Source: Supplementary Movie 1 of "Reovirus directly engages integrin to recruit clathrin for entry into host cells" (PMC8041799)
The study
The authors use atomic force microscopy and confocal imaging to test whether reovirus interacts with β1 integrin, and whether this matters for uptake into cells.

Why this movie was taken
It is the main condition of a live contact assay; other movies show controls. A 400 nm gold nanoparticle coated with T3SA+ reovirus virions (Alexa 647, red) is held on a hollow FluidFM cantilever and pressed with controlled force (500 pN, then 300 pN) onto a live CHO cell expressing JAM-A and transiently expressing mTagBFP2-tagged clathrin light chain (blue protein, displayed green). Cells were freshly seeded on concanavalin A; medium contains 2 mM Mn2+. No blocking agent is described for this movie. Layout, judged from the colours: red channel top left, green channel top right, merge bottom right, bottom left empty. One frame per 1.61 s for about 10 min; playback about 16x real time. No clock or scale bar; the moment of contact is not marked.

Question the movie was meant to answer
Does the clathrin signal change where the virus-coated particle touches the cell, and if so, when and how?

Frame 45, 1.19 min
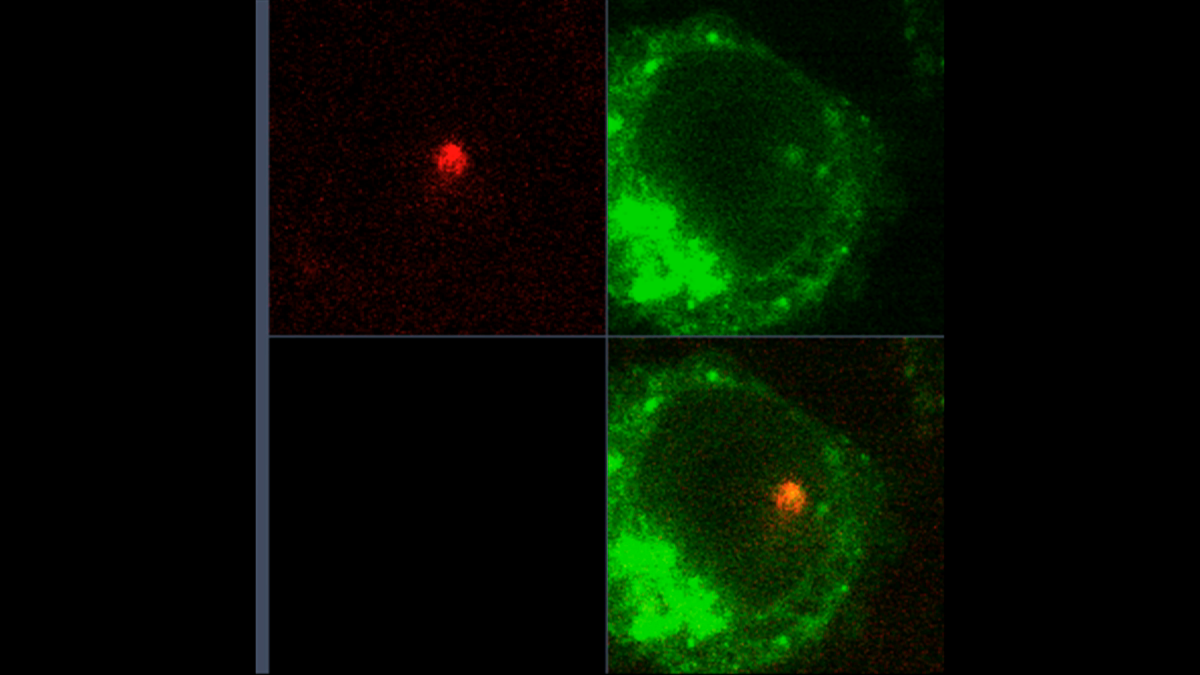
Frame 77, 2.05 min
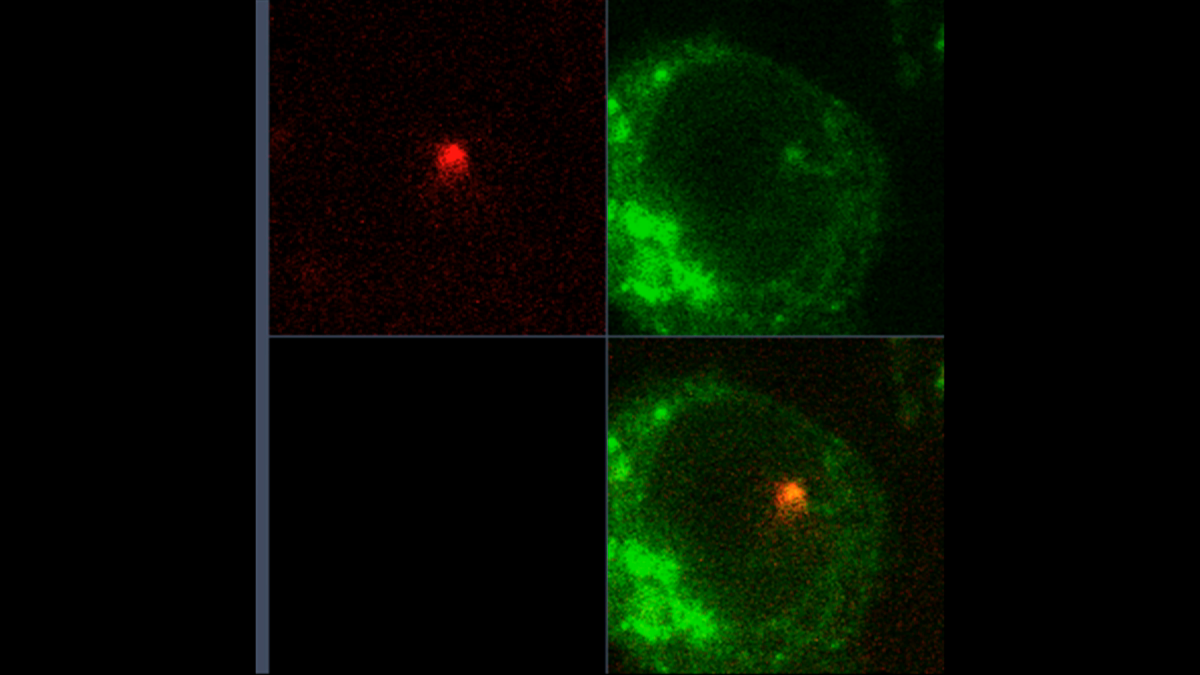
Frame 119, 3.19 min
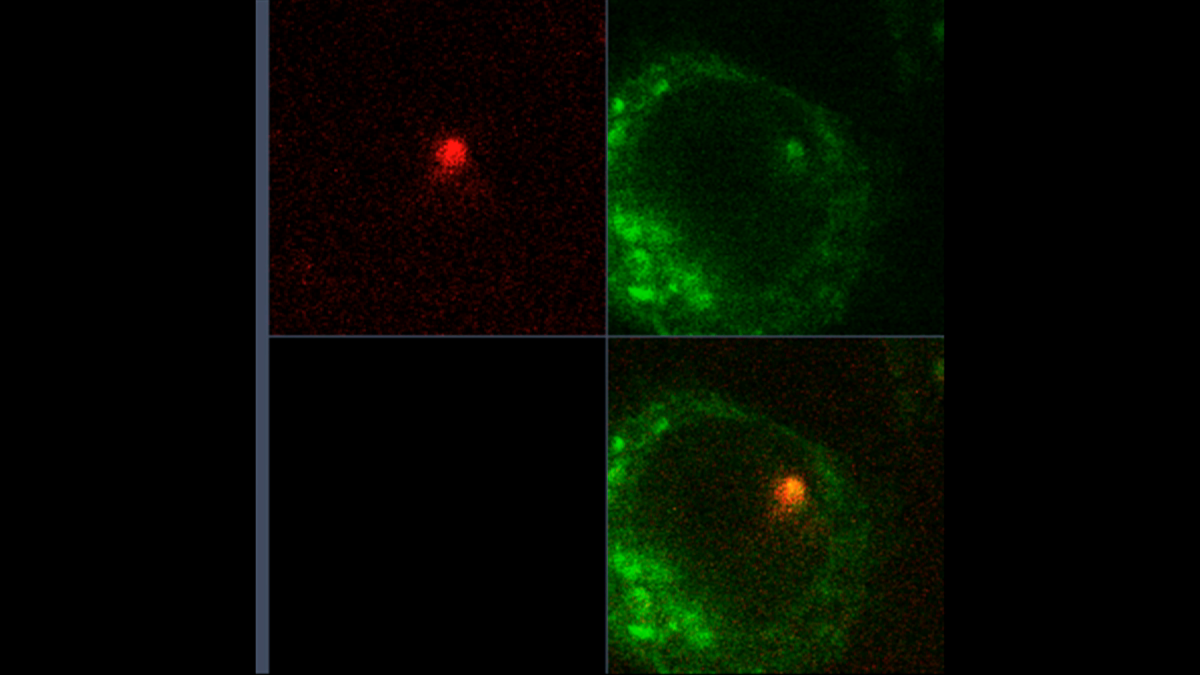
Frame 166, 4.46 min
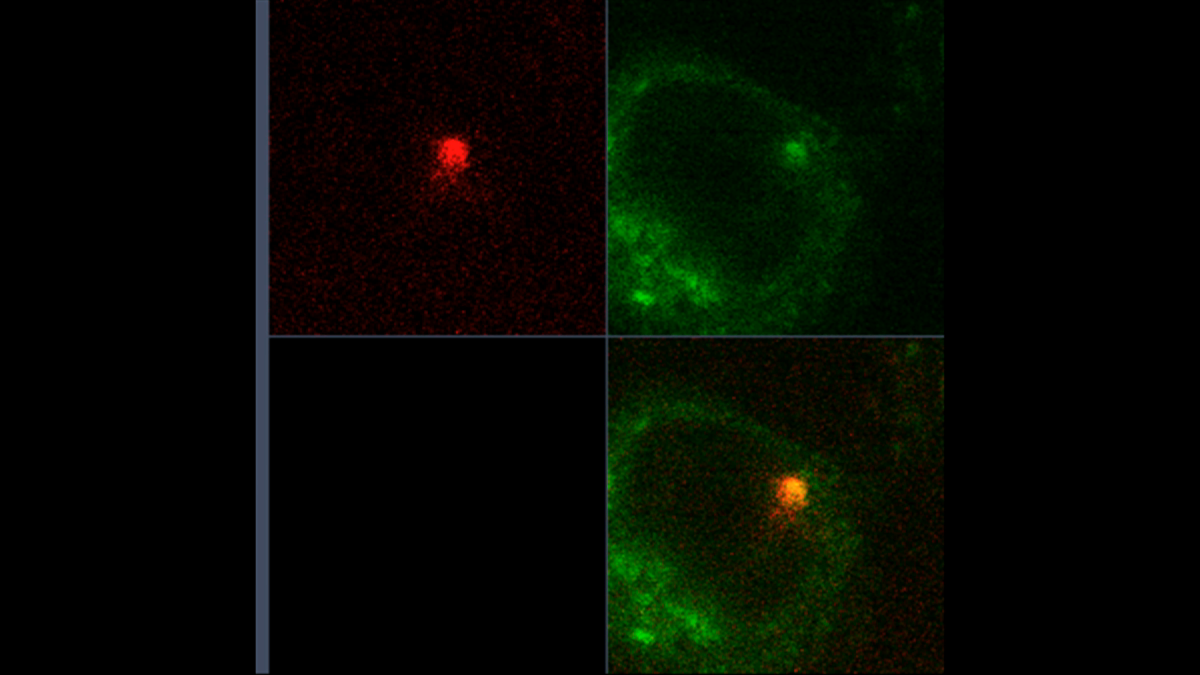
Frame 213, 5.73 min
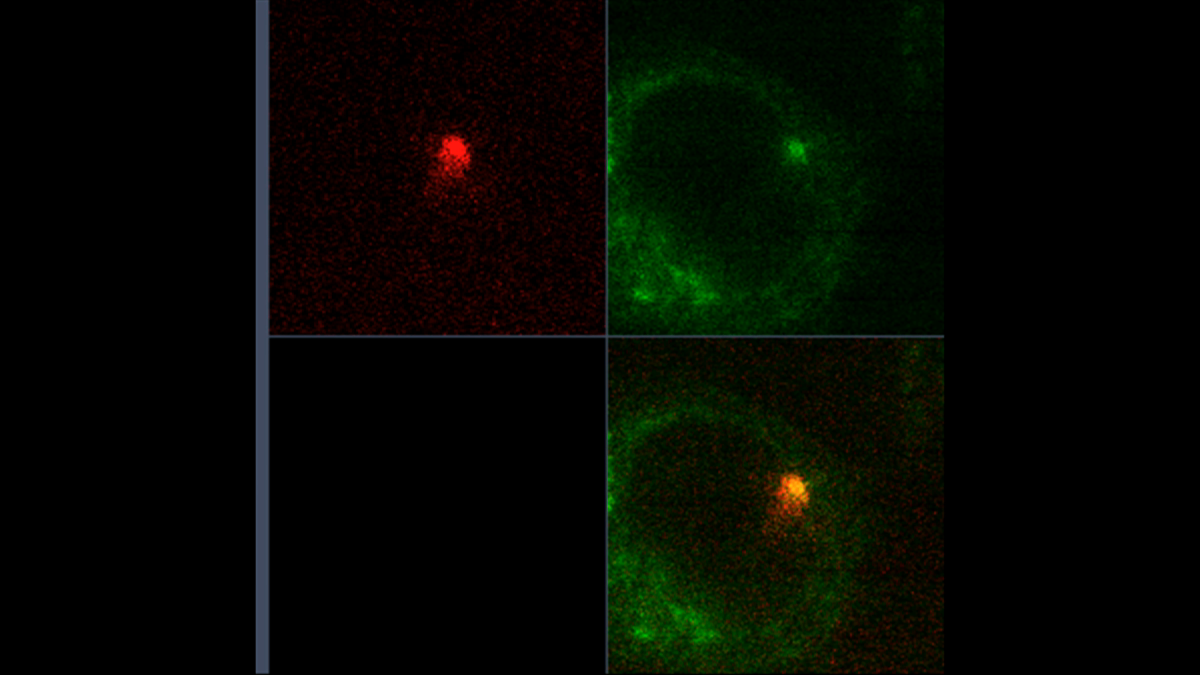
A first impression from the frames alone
The clathrin assembly at the contact outlasts an ordinary pit and holds or gains brightness while other long-lived clathrin structures fade. Seen: the light-chain focus is distinct by 1.19 min, grows to about 4.5 min and persists to 9.84 min. A compact perinuclear body, recognisable from about 3.2 min to the end, stays in place but dims steadily, so persistence alone does not protect a structure from fading. Established: ordinary pits last about a minute in other cells. Inference: if fading is mainly bleaching, the assembly must gain light chain on balance; exchange with a bleaching pool would only dim it. A stalled coat, a flat plaque or pits formed repeatedly at one tethered site would look the same here. Flicker could conceal repeated partial disassembly.

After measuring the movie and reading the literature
Clathrin under pressed virus bead persists, gain uncertain
In the one cell filmed, the clathrin spot under a virus-coated bead lasts over nine minutes while the rest of the cell fades, as the authors' own plot shows, but its apparent brightening may largely reflect a slow change in focus.

A clathrin pit normally forms and leaves in about a minute. Here the virus-coated bead is held on a cantilever, so the cell presumably cannot take it in. Does its clathrin spot persist, and does it gain material? The decisive tests, local bleaching, a volume series and particle release, cannot be run on this movie, so cause and mechanism stay untested.

Persistence is seen in 1 of 1 untreated virion movie. The spot appears at frame 23 and is present in every averaged window to frame 365. Raw brightness rises from 75 to 104 and contrast over a local ring from 28 to 76, while cytoplasm falls about fourfold. One perinuclear body loses 63% of its contrast between about 4.3 and 9.5 min, as the reader said. None of 5 control movies shows a growing spot. In the Neu5Ac merge a lasting green signal at the bead is mostly the red channel's display tint; a small residue within about one off-site SD remains.

The gain is less secure. The spot appears in a step when the whole image also shifts. The red core is clipped; its unclipped skirt grows by nearly half and rises with green. At frame 366 both channels vanish, and on return the skirt is at its early level and green contrast has dropped from 76 to 41. Frames with equal skirt give a late-to-early ratio of 0.83-1.28 across four radii and three backgrounds, not 2.7. If frame 366 was a change of contact, this match fails.

What survives is maintenance: at similar skirt the spot is about as bright after nine minutes, while the cell has lost most of its signal. If that loss is mainly bleaching and applies at the contact, fresh light chain must arrive. This is inference. No synchronised rhythm was found, with a detection limit of roughly 5-10%; unsynchronised pits, a plaque and a stalled coat remain indistinguishable.

The source paper already plots this. Fig. 6c has the same step near 35 s, plateau and later rise as a bleach-corrected ratio, and Fig. 6b shows the spot at 560 s. Supplementary Figs 6 and 7 show controls without it. Frustrated endocytosis at anchored integrin ligands is established, and clathrin at immobilised influenza virions has been followed, with peaks about every minute.

Verdict: persistence confirmed in one cell, net gain not shown at matched focus, and essentially in the source paper. What remains is a caution that the ratio rise in this movie may include a substantial focal part.

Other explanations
1. Rise wholly from focal drift or wrapping of membrane into the plane, no resupply: about 22%. For: skirt rise, jumps at 22-23 and 366, matched ratio near 1. Against: a fixed coat bleaching like the cell should lose most of its signal; but local bleaching was not measured and could be slower near gold (inference).
2. Particle or dye signal in the clathrin channel: about 7%. For: co-moves with the bead, does not bleach. Against: green rises 2.7-fold while red skirt rises 1.5-fold; four controls with separate panels have no positive local excess late (-3.5 to -1.5, off-site SD 2-4). Two cautions: Movie 3 (merge only) has green at the bead, 5.5 late, falling to 0.7-2.3 after removing red display tint of 0.075-0.11 (off-site SD 2.1), so a small residue is not excluded; and control particles look dimmer in red (skirt 0.4-13.5 against 23-34), with unknown display scaling, so weak leakage would be harder to see there.
3. Membrane or cytoplasm pushed into the plane: about 6%. Against: no focus at control particles; but cells and positions differ.
4. Repeated unsynchronised pits, a plaque or a stalled coat: forms of the best explanation, not separable here.

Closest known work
Nearest: PMC8041799 (opened), the source: same data as a ratio, no lifetime discussion in passages read.
PMC6148028 (opened): clathrin plaques persist because integrin αvβ5 or other receptors are anchored to stiff substrate (frustrated endocytosis). Same principle; different integrin, ventral surface, no virus.
PMC12032206 (opened): influenza virions fixed to glass, clathrin and AP2 followed for 10 min, clathrin peaking about every 62 s. Same tethered-virus idea; repeated peaks are not visible here.
PMC2731173 (opened): pits last 62±16 s, plaques 271±141 s; mentions clathrin arrays around beads.
PMC2667253 (opened): VSV pits 110 s against 51 s; cites live imaging of reovirus capture.
Left as new: only the focus caution and the absence of a synchronised rhythm, both in one cell.

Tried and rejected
Normalising green to red core: rejected, core clipped. Nuclear edge and radial outlines as a depth gauge: too noisy and confounded by cell movement. Particle emission as the main source: unlikely on controls, with the scaling and Movie 3 residue cautions. Rhythmic pit cycles: none, with injected positive controls. Duplicate frames: none. A single 28% gain from one skirt radius: replaced by the range over four radii and three backgrounds.

